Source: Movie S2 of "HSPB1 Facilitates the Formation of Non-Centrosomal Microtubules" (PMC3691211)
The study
The authors compare cultured mammalian cells with low or high levels of HSPB1 (also called HSP27), a chaperone that binds tubulin and microtubules, and test whether its level affects how the microtubule network is formed and arranged.

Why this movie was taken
It looks at steady-state CHO cells, with no drug treatment to depolymerise microtubules. Top row: CHO HSPB1− (naive, low endogenous HSPB1). Bottom row: CHO HSPB1+ (stably overexpressing HSPB1-V5). All were transfected with EB1-GFP, which marks growing microtubule plus ends as moving comets. Grey scale is inverted, so dark means more EB1-GFP. Left: maximum intensity projection of the z-stack at each time point. Right: the same data as a cumulative maximum projection over elapsed time, so comets build up into tracks. Spinning disk confocal, one stack every 3 s; 21 frames, no printed clock or scale bar. Cells were chosen with the centrosome between nucleus and glass.

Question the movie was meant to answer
Where in the cell do growing microtubules start, and does this differ with HSPB1 level?

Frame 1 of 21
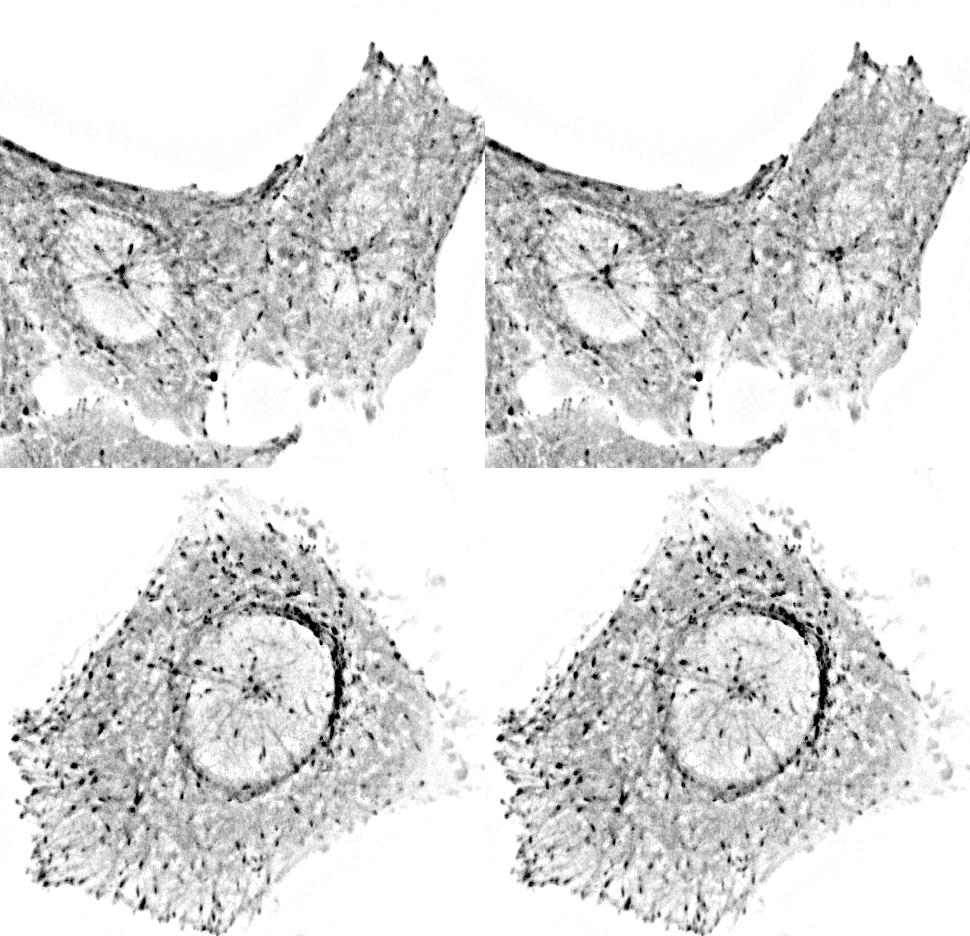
Microtubules are growing throughout these interphase CHO cells, some apparently from the centrosome and many others with their tips already far out in the cytoplasm. EB1 binds the GTP-tubulin-rich cap of a growing plus end and falls off as the lattice behind it hydrolyses its GTP, so each short EB1-GFP dash is a growing end, not a whole microtubule. The centrosome's γ-tubulin complexes normally seed a radial array, but Golgi membranes, free minus ends and rescued microtubules can also supply growing ends. HSPB1 binds tubulin and microtubules, so its level might shift that balance.

Each HSPB1− cell has an EB1 focus made of a few adjacent spots against its EB1-poor nucleus, with comets and faint fibres radiating from it, as expected of an active centrosome. The HSPB1+ cell has one main spot ringed by short comets, and many more comets crowd its cytoplasm and the protruding edge, where they lie roughly perpendicular to the margin. EB1 also piles up along one side of its nucleus, probably on microtubules bundled around the nuclear envelope.

Position alone cannot give origin: peripheral ends may have started at the centrosome minutes ago. The cumulative projection still equals the single time point, so only the coming tracks can show where growth starts.

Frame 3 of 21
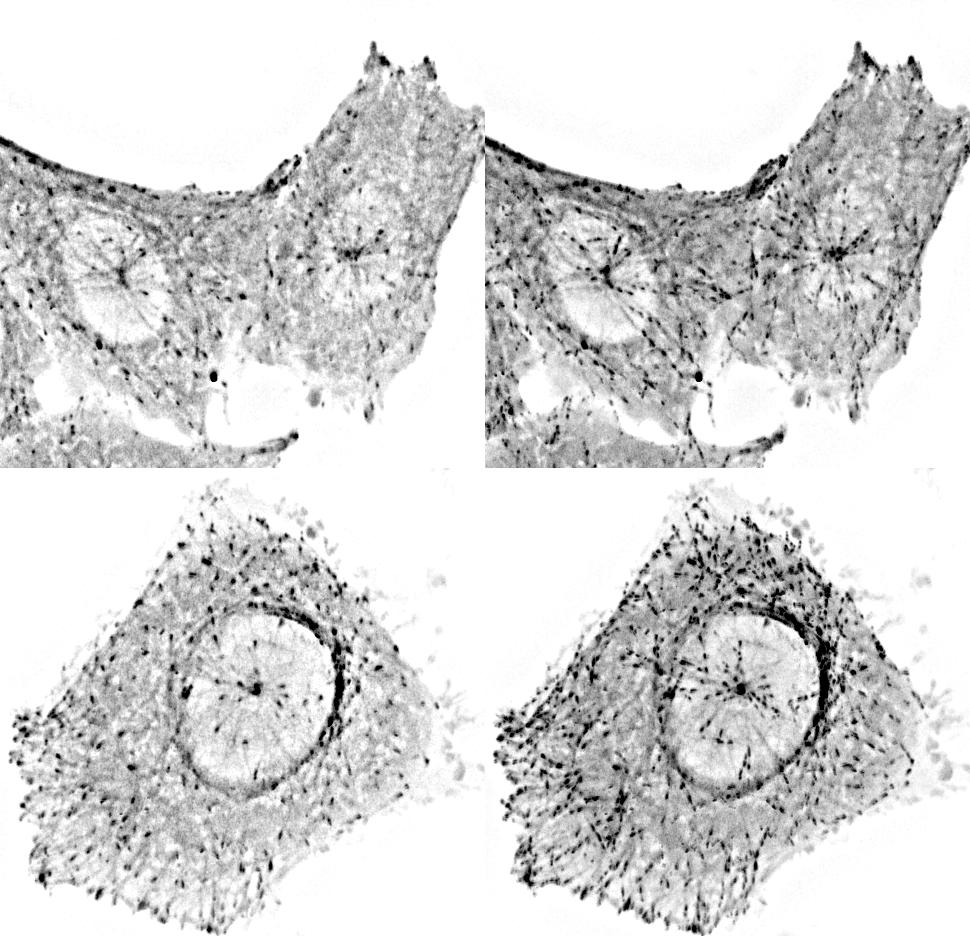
Microtubule ends are elongating steadily in both cell types, and over these 6 s their successive positions begin to line up as short dashed tracks. Each stack adds one dash as EB1 moves onto newly added tubulin and leaves the older lattice, so the spacing between dashes reflects growth speed.

Centrosomes are clearly active at both HSPB1 levels: rows of dashes radiate from the focus at each HSPB1− nucleus and from the one at the HSPB1+ nucleus. The HSPB1+ focus has tightened, probably because the comets that ringed it at the start have grown away from it. Many HSPB1+ tracks also lie far from it, in the cytoplasm and toward the protruding edge. These could be non-centrosomal starts, rescues, or older centrosomal microtubules still growing; 6 s is too short to tell.

EB1 beside the HSPB1+ nucleus stays put while comets move, which fits a persistent bundle with many overlapping ends or some EB1 along its lattice.

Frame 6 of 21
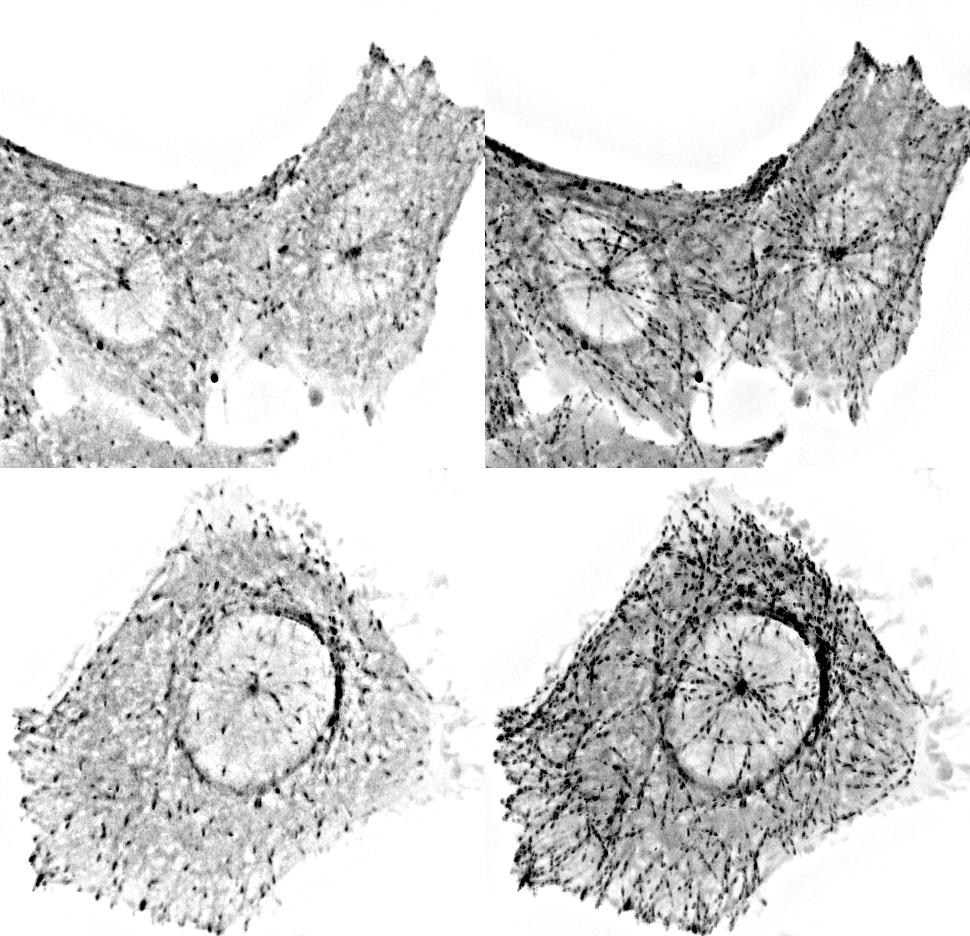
Centrosomes keep releasing new growth at both HSPB1 levels, and by 15 s the tracks are long enough to compare with a radial pattern. In the HSPB1− cells many dashed rows point back to the focus over each nucleus, and the right-hand cell has built a clear aster whose rays pass beyond the nucleus into the cytoplasm. The HSPB1+ centrosome also gains rays in nearly all directions, so high HSPB1 has not silenced it.

What sets the HSPB1+ cell apart is the dense set of tracks outside this aster, many crossing or curving. Even over the nucleus, one row runs sideways below the centrosome instead of away from it. Such ends could come from non-centrosomal seeds or rescues, but a centrosomal microtubule bending over the nucleus would look the same once the z-stack is flattened. More crossings also accumulate simply because this cell has more comets. The perinuclear EB1 band persists, which supports a stable bundle.

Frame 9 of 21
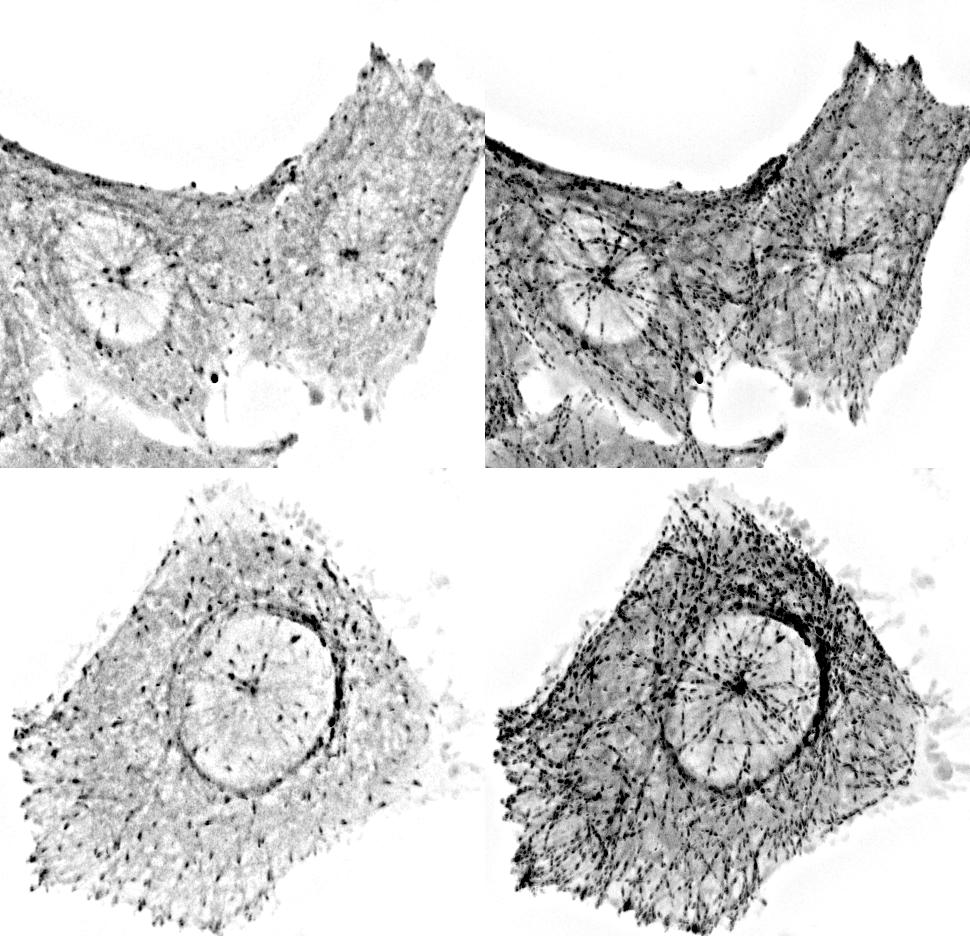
Centrosomes at both HSPB1 levels keep launching microtubules through 24 s, so steady-state centrosomal nucleation does not depend on high HSPB1. Fresh comets sit close to each focus, and their tracks thicken the asters. Faint continuous rays over the nuclei also appear in single stacks, probably weak EB1-GFP binding along older lattice, which would make part of the centrosome-attached array visible directly.

The HSPB1+ cell still differs mainly outside its aster. New dashes fill its cytoplasm and margin with short, crossing tracks, while the cytoplasm around the right-hand HSPB1− nucleus stays sparser. This fits more non-centrosomal starts, but also more rescues or a larger standing population of growing ends. The sideways row below the HSPB1+ centrosome was laid down by a single end, and it has not lengthened since about 15 s. Its last dash lies short of the nuclear rim, so that end probably paused or underwent catastrophe.

EB1 dashes now also mark the lower rim of the HSPB1+ nucleus, suggesting that microtubules bend to follow the envelope there, beside the persistent bundle.

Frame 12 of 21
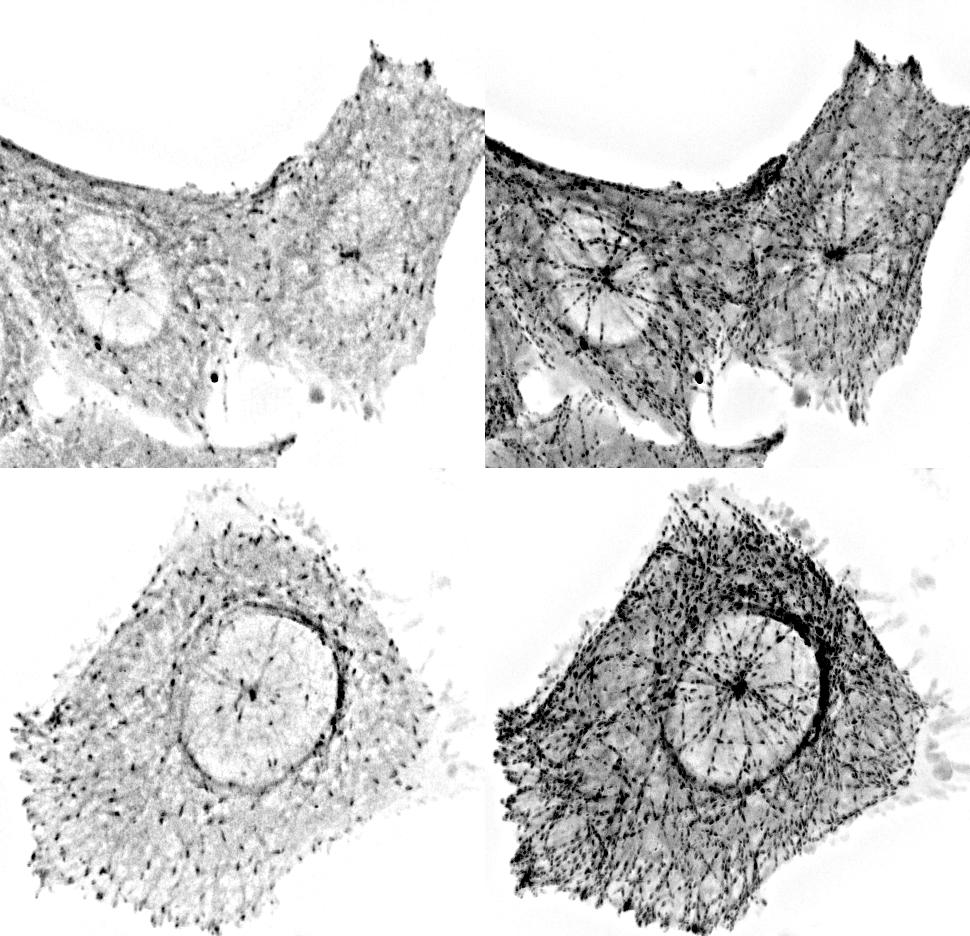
Microtubule growth stays at a dynamic steady state through 33 s. Tips keep reaching the HSPB1+ cell's margin, yet the edge does not advance and comets there are still discrete in each stack. Arriving ends must therefore stop growing or lose their EB1 cap while others replace them, probably through catastrophe followed by rescue or new growth. In 3T3 fibroblasts, both catastrophes and rescues become more frequent toward the margin [PMC4962100].

The HSPB1+ centrosome remains active: its focus is compact again, with a small group of comets just outside it that shifts outward over the last stacks, as expected of ends recently released or regrowing there. In both HSPB1− cells the focus keeps two adjacent EB1 spots that stay in place while comets leave around them. Spots this steady are probably the two linked centrosomes or centrioles of an interphase cell, since young comets would move off.

The perinuclear band looks beaded, with dashes whose arrangement changes, so growing ends probably run along a stable bundle there. HSPB1+ cytoplasmic tracks now overlap so heavily that the projection shows where growth passed better than where it began.

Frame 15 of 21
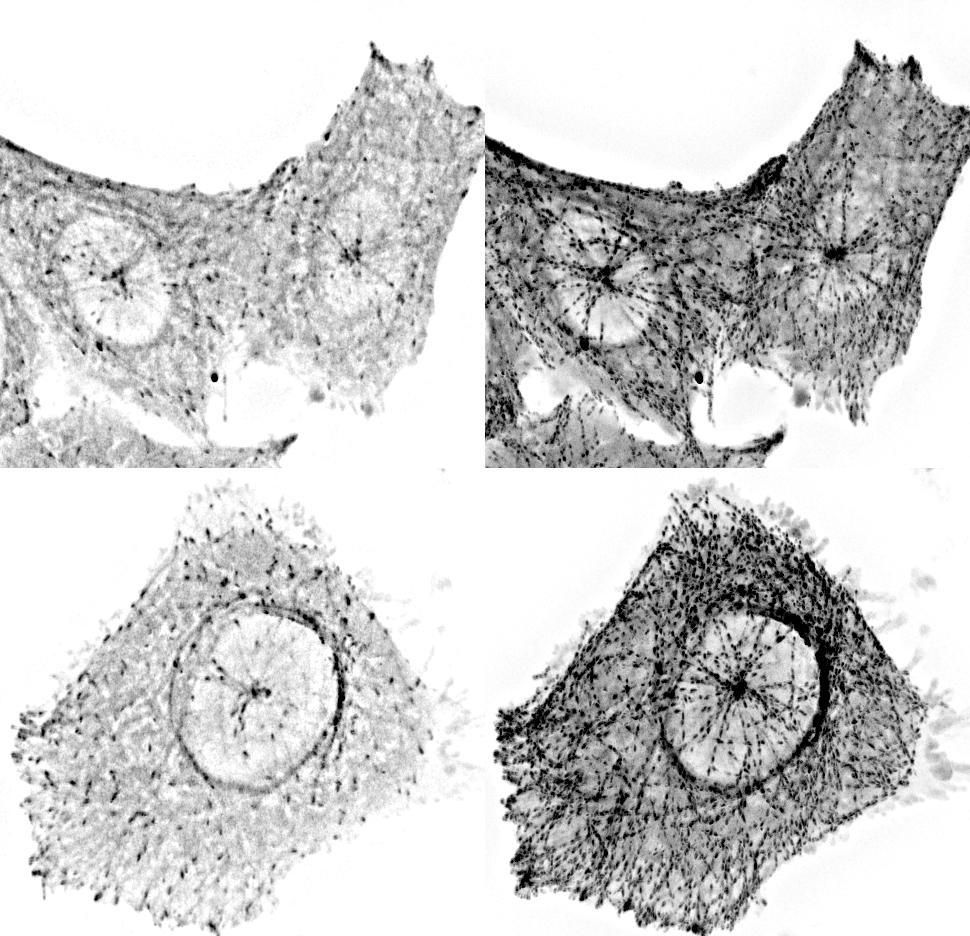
Centrosomes at both HSPB1 levels release microtubules unevenly from moment to moment, although growth across the cells stays steady through 42 s. In the HSPB1+ cell several comets now sit close together on two paths, one leaving the centrosome in a short curve and one running toward the nuclear edge. Several ends in file suggest that microtubules follow shared routes, with new or rescued ends growing along older ones. The HSPB1+ focus also looks double in this stack, but the second spot is new, so it may be a young comet. The paired spots at both HSPB1− centrosomes differ in that they hold their places, even when fresh comets beside the right-hand pair make it look like an irregular cluster.

Microtubules also curve with the cell's own geometry. Dashes and faint fibres fan from the persistent perinuclear band into the nearby HSPB1+ cytoplasm, and a faint fibre follows a straight, non-protruding side. The band may therefore guide ends outward, but whether any start there remains unresolved.

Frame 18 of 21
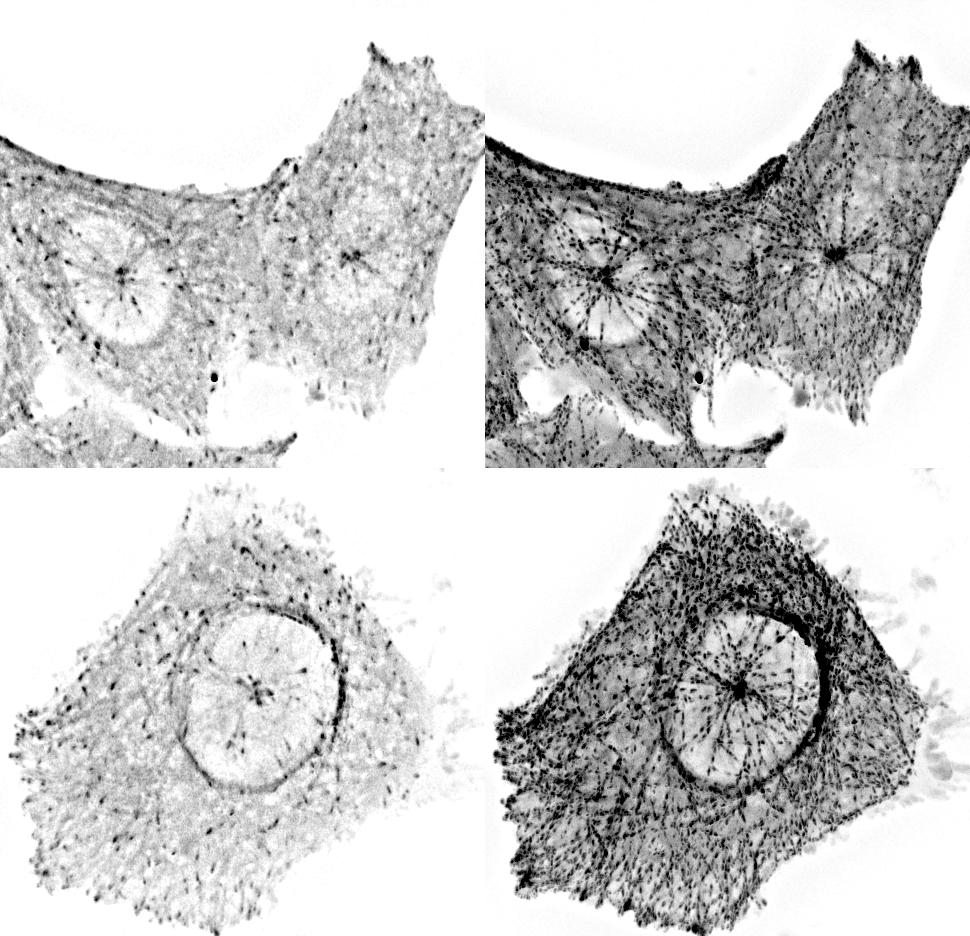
The HSPB1+ centrosome has sent out a group of growing microtubules, followed by a fresh set. From 42 to 51 s the comets just below the focus move outward across the nucleus as a loose group. Behind them the focus contracts to a single spot, then opens into several short dashes, with new comets on the side toward the perinuclear band. The brief "double" focus was therefore probably young ends leaving together, not separating centrioles. This outward movement is direct evidence for centrosomal starts at high HSPB1, through new nucleation or regrowth of short microtubules still anchored there.

The left-hand HSPB1− centrosome does the same: several comets leave its lower side almost together and spread outward along separate rays, while its two spots stay in place. Release in groups is therefore not special to high HSPB1.

Centrosomal starts are easiest to follow because they cross the EB1-poor nucleus; ends in the crowded HSPB1+ cytoplasm still cannot be traced to an origin. The cumulative map changes little, because most new growth falls on ground already covered and bleaching makes later comets fainter. The persistent perinuclear band stays in place.

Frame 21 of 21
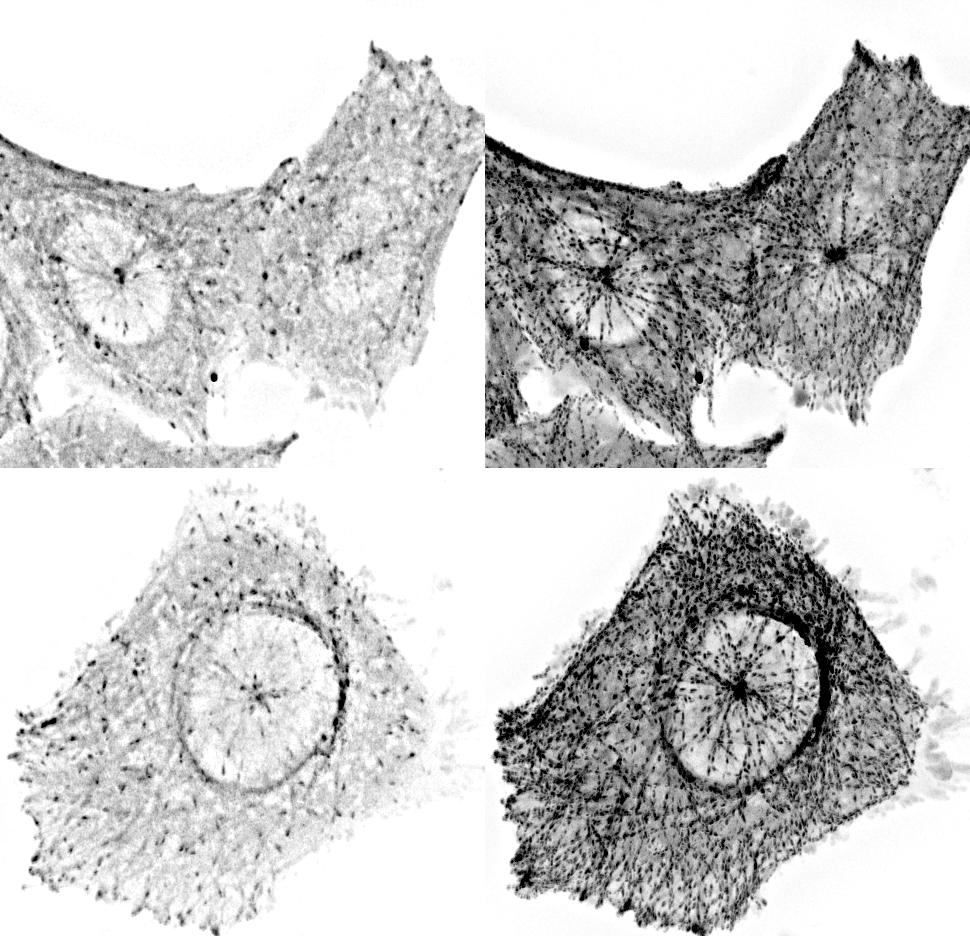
Centrosomes are still the clearest starting points for growth at both HSPB1 levels when the movie ends at 60 s. The HSPB1+ focus contracts, then reopens into a star of short comets, with faint rays reaching toward the nuclear rim. Ends from the earlier group continue down across the nucleus and approach its lower edge. The group released by the left-hand HSPB1− centrosome spreads in the same way, and its leading comets now near the lower edge of that nucleus, while the right-hand focus remains active too.

High HSPB1 therefore has not replaced centrosomal growth in this cell. Its dense, crossing cytoplasmic tracks could mean that HSPB1 favours non-centrosomal starts, but more rescues, a larger or curlier standing array, or more EB1-GFP would also fit. Three cells cannot separate these. Regrowth after complete depolymerisation would be a cleaner test, because no old microtubules would remain to be rescued.

The perinuclear band has lasted the whole minute while its beads rearranged, which supports a stable bundle carrying dynamic ends.

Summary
Microtubules in these CHO cells grow at a dynamic steady state for the full 60 s. EB1-GFP binds the GTP-tubulin-rich cap of each growing plus end and leaves as the lattice ages, so successive comets trace growth paths. At 0 s, ends are already growing near the centrosomes and far out in the cytoplasm. By 15 s their tracks form asters at both HSPB1− nuclei and the HSPB1+ nucleus, and these fill in through 33 s. From 42 s to the end, a group of comets moves away from the HSPB1+ centrosome and another from the left-hand HSPB1− centrosome. At 60 s all three centrosomes remain active. The HSPB1+ cytoplasm fills with denser, more crossing tracks, and its ends keep reaching a margin that does not visibly advance. Growth there must therefore stop and be replaced, probably through catastrophe and rescue or new nucleation. A perinuclear EB1 band persists while its beads rearrange.

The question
The movie answers partly. Growth clearly starts at the centrosome at both HSPB1 levels, as shown by the asters in frames 6 and 12 and the outward-moving groups in frames 15 to 21. In the HSPB1+ cell many more tracks lie outside the aster and run in mixed directions (frames 6 to 21), which fits more non-centrosomal starts. Beyond the nucleus it holds roughly one and a half to two times as many comets per area as the HSPB1− cells, except at the far tip of the right-hand one. HSPB1− cells also have off-centre tracks, so any difference is probably one of degree. Most peripheral tracks cannot be followed to their first comet, and rescue, bent centrosomal microtubules or more EB1-GFP could contribute; in 3T3 fibroblasts, rescues and catastrophes both rise toward the margin [PMC4962100]. Two HSPB1− cells and one HSPB1+ cell cannot establish that HSPB1 causes the difference.

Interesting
First, one side of the HSPB1+ nucleus keeps a strong EB1 band throughout. It probably marks bundled microtubules carrying dynamic ends, and may depend on HSPB1 or on cell shape. In the study's additional steady-state sequence, one HSPB1+ cell has a thinner arc and another shows no clear one. I am fairly sure it is a bundle and unsure of the cause. Tubulin, γ-tubulin and acetylated-tubulin staining across many cells, with HSPB1 knockdown, would test this.

Second, centrosomes at both HSPB1 levels seem to release ends in groups (frames 15 to 21). This could mean pulsed nucleation, synchronised regrowth or chance. My confidence is low, and counting departures in faster, longer movies against a random model would decide.

Third, each HSPB1− focus keeps two adjacent EB1 spots for the whole minute, while the HSPB1+ focus has one lasting spot. The pairs are probably the two centrosomes that a linker holds together through most of interphase [PMC9597181]; the HSPB1+ pair could be closer or stacked along the viewing axis. If the cells differ in cell-cycle stage, that could alter nucleation regardless of HSPB1. My confidence is moderate; centrin, γ-tubulin and a cell-cycle marker would test it.

Fourth, EB1 stays concentrated along the concave margin of the HSPB1− cells, whereas comets meet the HSPB1+ protruding edge end-on. Contractile actin probably bends microtubules along concave edges, though a thicker edge could also darken the projection. My confidence is moderate; imaging actin with tubulin on micropatterns, with and without myosin inhibition, would test it.

